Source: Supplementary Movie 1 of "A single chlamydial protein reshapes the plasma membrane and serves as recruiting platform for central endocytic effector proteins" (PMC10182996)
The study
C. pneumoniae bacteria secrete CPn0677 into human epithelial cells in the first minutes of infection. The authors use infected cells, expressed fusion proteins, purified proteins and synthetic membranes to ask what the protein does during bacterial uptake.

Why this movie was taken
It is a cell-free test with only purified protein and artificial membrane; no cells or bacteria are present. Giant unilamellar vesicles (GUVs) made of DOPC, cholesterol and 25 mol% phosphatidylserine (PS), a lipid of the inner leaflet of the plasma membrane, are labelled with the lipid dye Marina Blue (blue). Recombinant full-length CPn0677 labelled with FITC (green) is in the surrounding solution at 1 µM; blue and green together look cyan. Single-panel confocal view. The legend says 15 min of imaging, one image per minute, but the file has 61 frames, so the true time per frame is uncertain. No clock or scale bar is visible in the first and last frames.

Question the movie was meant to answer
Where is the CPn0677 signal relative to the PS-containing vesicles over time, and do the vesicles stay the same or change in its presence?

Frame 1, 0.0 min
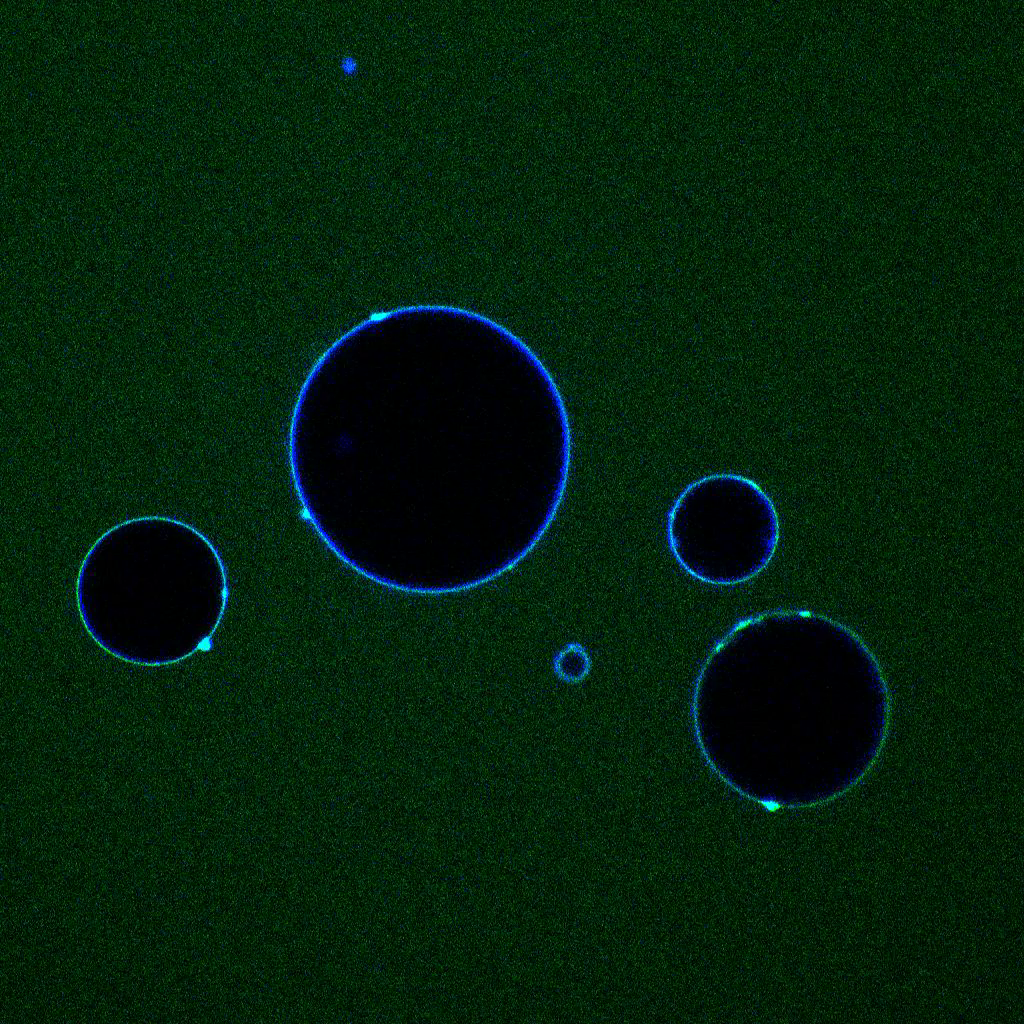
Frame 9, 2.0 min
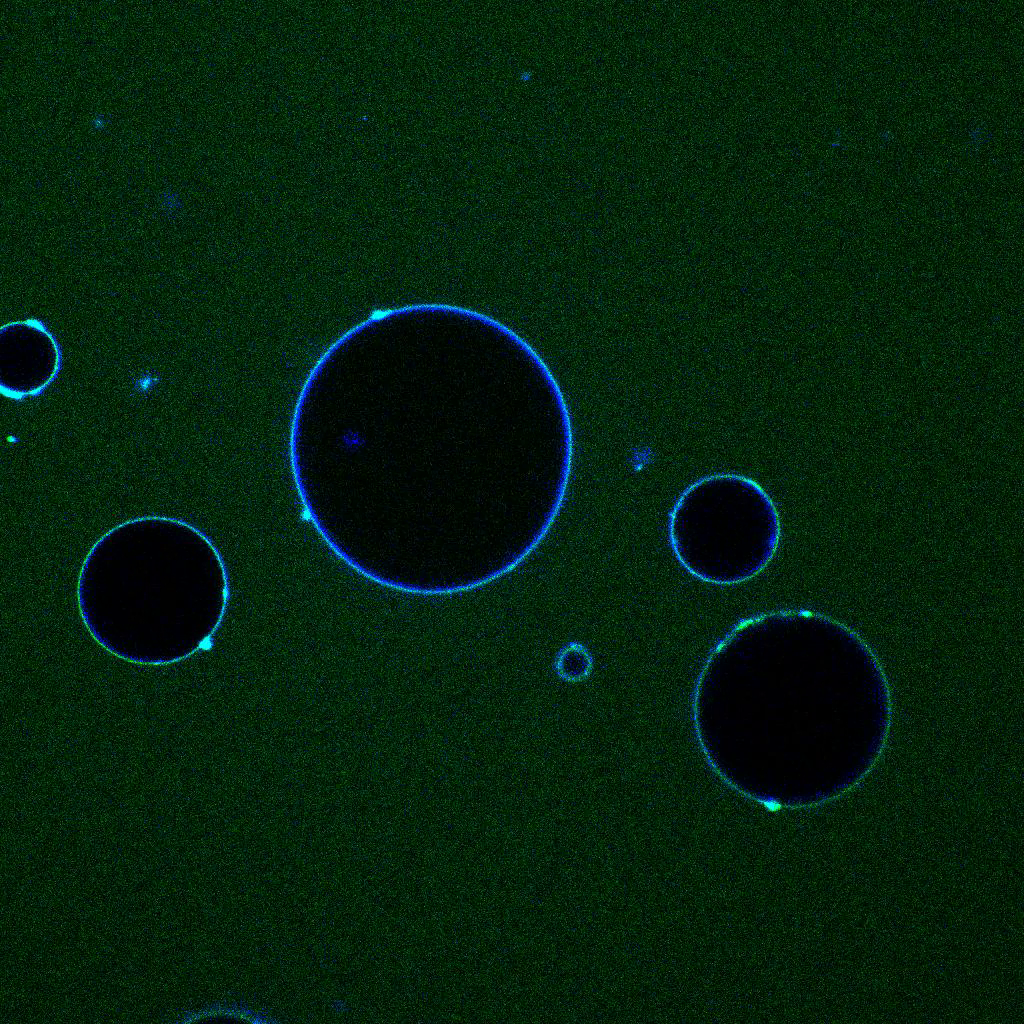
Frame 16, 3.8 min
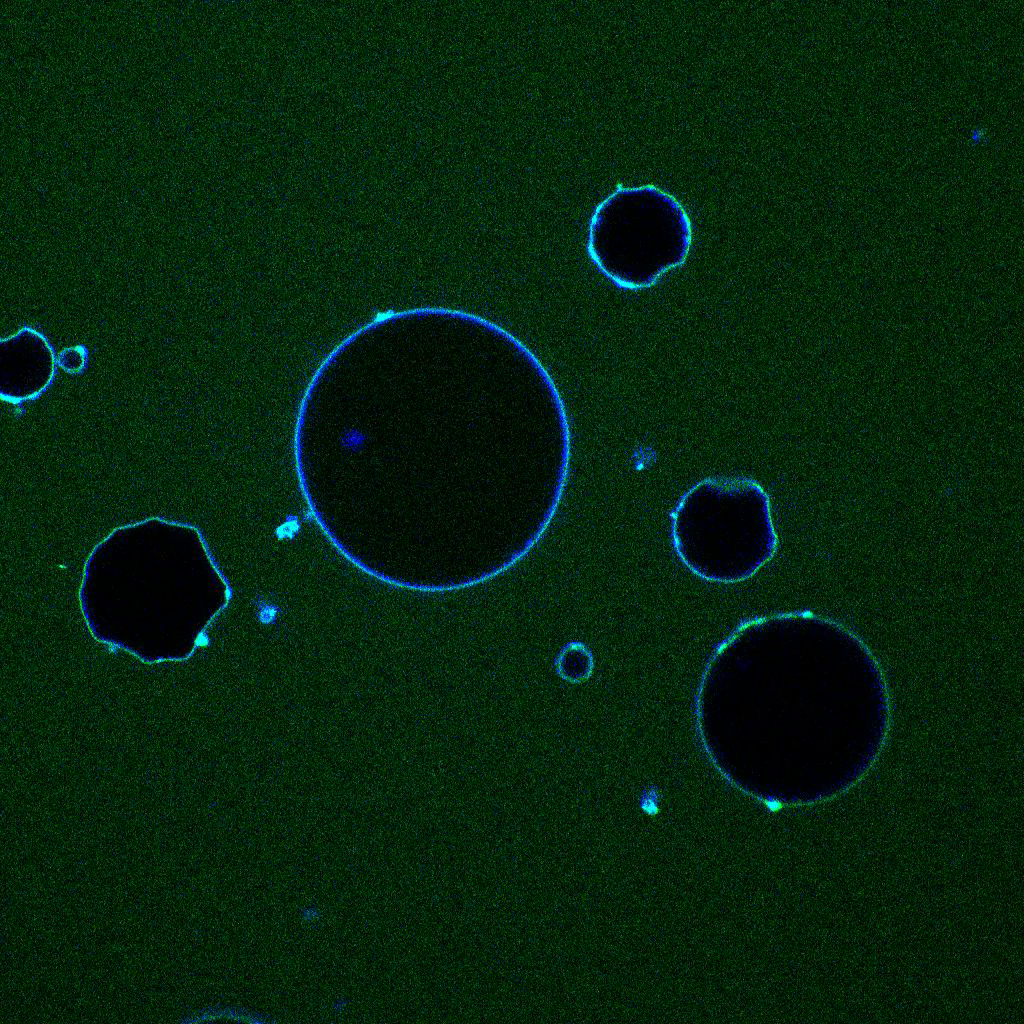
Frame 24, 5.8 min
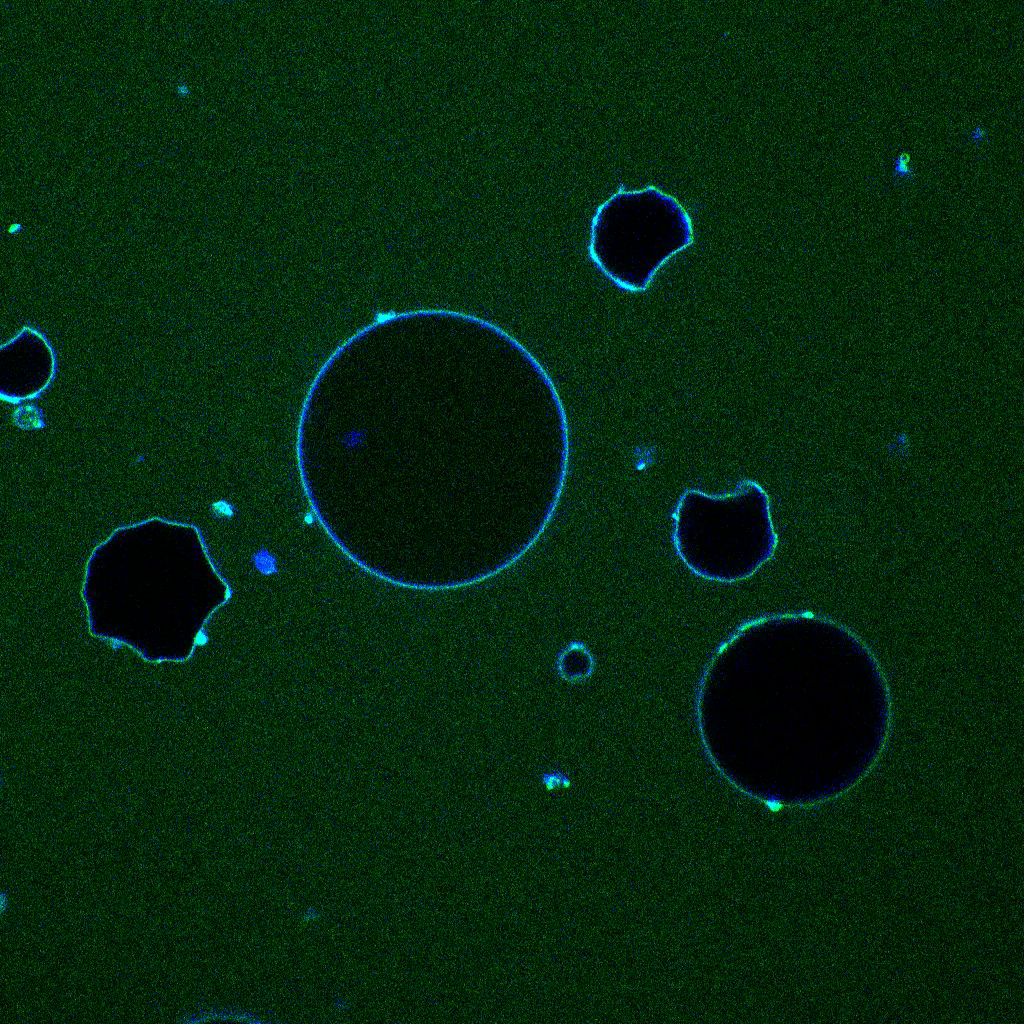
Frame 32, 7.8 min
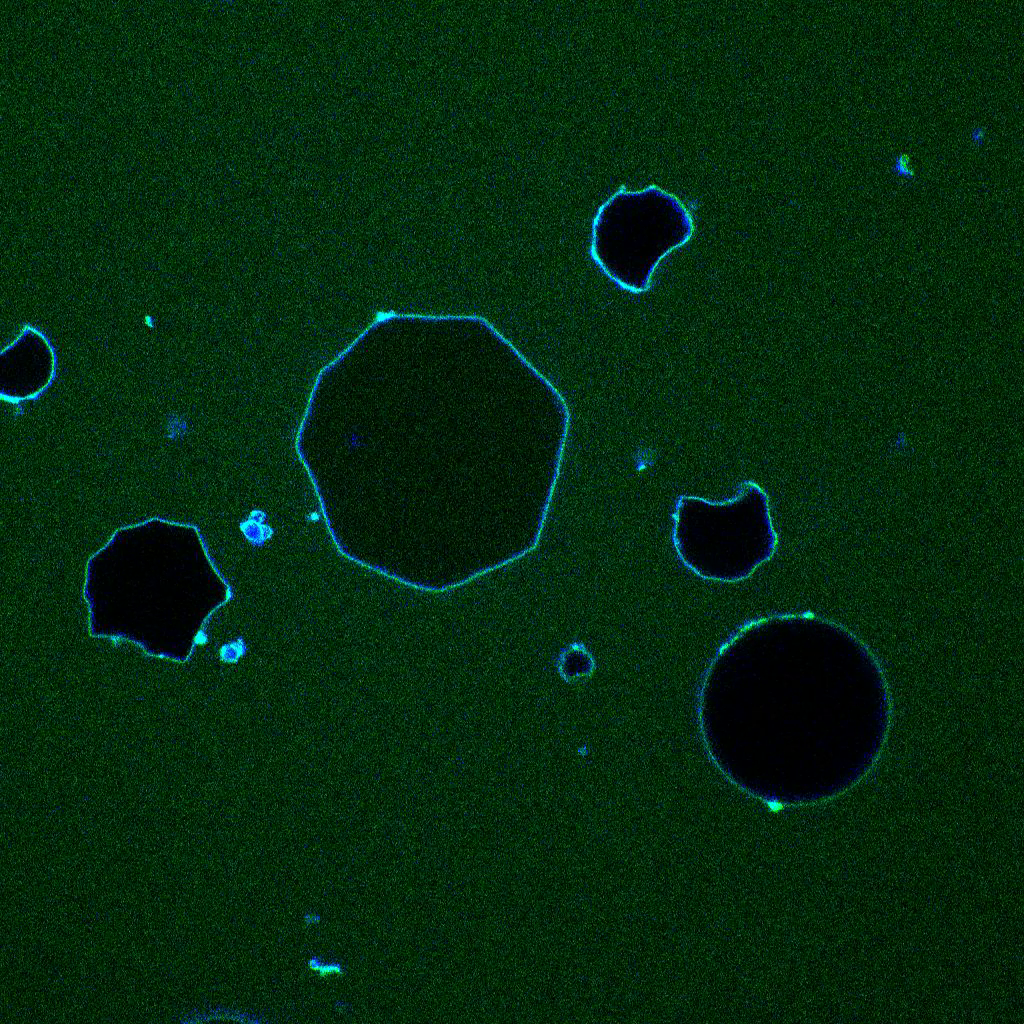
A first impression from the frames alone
Leakage and buckling are uncoupled: leak first, leak after, or buckle while sealed. Frames: the largest lumen fills within the first minutes, long before faceting; the left-hand lumen fills only after scalloping; the lower-right GUV facets while its lumen still excludes FITC. Filling is gradual and spatially even, unlike a burst. Inference: permeabilisation and shape change may be two separate effects, or two outcomes set by lamellarity and tension. The largest lumen also slows near 60-70% of the outside level, which may reflect transient or closing pores or a mixture of permeant and impermeant FITC species. An effector that can open membranes is not part of the background.

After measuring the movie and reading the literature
Vesicles leak and crumple in no fixed order
In one movie of artificial vesicles with a purified Chlamydia protein, one of five scored vesicles filled with fluorescent solution minutes before turning angular, three turned angular first and one turned angular while almost empty, so the two events need not come in one order, but whether the protein causes the leak is untested.

What cannot be said comes first. These files contain no protein-free vesicles followed for leak, no inert tracer and no free-dye check. Whether CPn0677 opens membranes is therefore untested. What can be read is the order of two events, filling and buckling, in single vesicles.

In Movie 1 five vesicles can be scored. One, the largest, leaks first: lumen/outside is 0.02 at frame 1, 0.28 at frame 11 and 0.60 at frame 31, while its outline stays smooth until about frame 29. Three buckle first at frames 12-16 and pass a small filling limit only at frames 32-36. Two of these are clear; the third ends at only 0.057, where rim blur matters. The fifth, at lower right, facets in the last two frames with a lumen below 3%. Its lumen drifts up slowly and crosses my limit at frame 59, with the shape change, so I call it nearly empty and not sealed. Filling of the large lumen is even, and its neighbours stay dark, so optics do not explain it.

The other movies add one example of each half. One of 16 vesicles in Movie 2 fills to about 43% and stops without clear buckling. One of six in Movie 3 becomes star-shaped with a constant dark lumen. Movie 4 shows no filling onset, and its one filled vesicle loses signal.

Several results limit the claim. In Fig. 2d, ten minutes after CPn0677, none of five vesicles looks green-filled or angular; S2f agrees with one. Fig. 4b row 2 has a faint lumen without CPn0677. Coverage gives mixed evidence: the first leaker has the lowest green/blue rim ratio, but the least-filled vesicle has the lowest absolute green. The bath signal rises 34% from frame 14, so concentration or mixing may deflate vesicles. Lasting area loss is staggered from frame 12 to 22, which speaks against a single bath step but not against deflation.

The paper reports the angular shapes, not the filling. Fig. 1f shows this field with a display that hides the filled lumen. The same group reported slow entry of CPn0473 into PS vesicles, so protein-associated slow filling is a known kind. What is new is a small, unreported observation for CPn0677: filling occurs in this sample and has no fixed order relative to buckling. Cause, pore size and generality need controls.

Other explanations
1. Free FITC or a labelled fragment is a main part of the signal (40%). For: NHS-FITC label; no dye-removal check in passages read. Against: the same dye stays out of neighbours, so a vesicle-specific opening is still needed.
2. Spontaneous or handling leak unrelated to CPn0677 (50%). For: 1 of 16 leaks in Movie 2, one pre-filled in Movie 4; Fig. 4b row 2, without CPn0677, has a faint red lumen. Against: Fig. 2d without CPn0677, 0 of 5 obviously filled, but these are selected stills. In Movie 1, lumen ratio exceeds 0.1 in 4 of 6 tracked.
3. Osmotic deflation drives buckling (50% as contributor). For: sucrose-filled GUVs in PBS; end areas 0.66-0.89 of early; bath signal rises from f14 near small-GUV buckling. Against: left roughness rises at f10-12; lasting area loss is staggered (f12, f13, f20, f20, f22), not synchronous as a single bath step predicts; the largest facets after more than half filling. A z-shift can mimic area loss.
4. Protein coverage sets leak. Not settled. Against: the first leaker has the lowest green/blue rim ratio (0.54; others 0.74, 0.94, 1.02). For: the least-filled lower-right GUV has the lowest absolute green rim (82 against 117-128). n=4.
5. Lamellarity (30%). The brightest blue rim leaks first and loses blue (216 to 119), unexplained (bleaching, quenching, tilt).
6. Optical artefact: under 3% for the largest GUV.

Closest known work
Nearest, PMC6789132 (passages opened): CPn0473, another C. pneumoniae PS-binding protein, lets carboxyfluorescein out (50% by about 2.5 min) and Alexa594-protein in (50% by 8.5 min) of DOPS-GUVs that stay stable, with a deletion control. Same: slow entry into intact PS-GUVs. Left as new: an unreported filling with CPn0677, and its variable order relative to buckling, without proof of cause.
PMC6345803 (passages opened): septins make spiky GUVs; volume constant in a separate pipette test; no leak timing in passages read.
PMC11344771 (passages opened): SemD (CPn0677) on PS-GUVs, rim signal; my search words found no leak or angular report.
PMC12415194 (search abstract only): transient graded or all-or-none leakage by peptides.
PMC3001441 (search abstract only): permeabilisation by alpha-synuclein oligomers.

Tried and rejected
Withdrawn from my first version: that all tracked vesicles begin losing area at f12 (lasting loss is staggered f12-22; lower right recovers above its early median until f20); that coverage as a trigger is rejected (n=4, mixed); that other Movie 4 GUVs all stay round; that the lower-right GUV is simply sealed. Also rejected: haze or gain as source of the large lumen; a fixed 60-70% plateau; Movie 3 as a protein-free control. A check gave no output; a check used wrong centres and is discarded (redone). Movie 2 green is unusable (median 0), so CPn0677 presence at its leak is not verified.

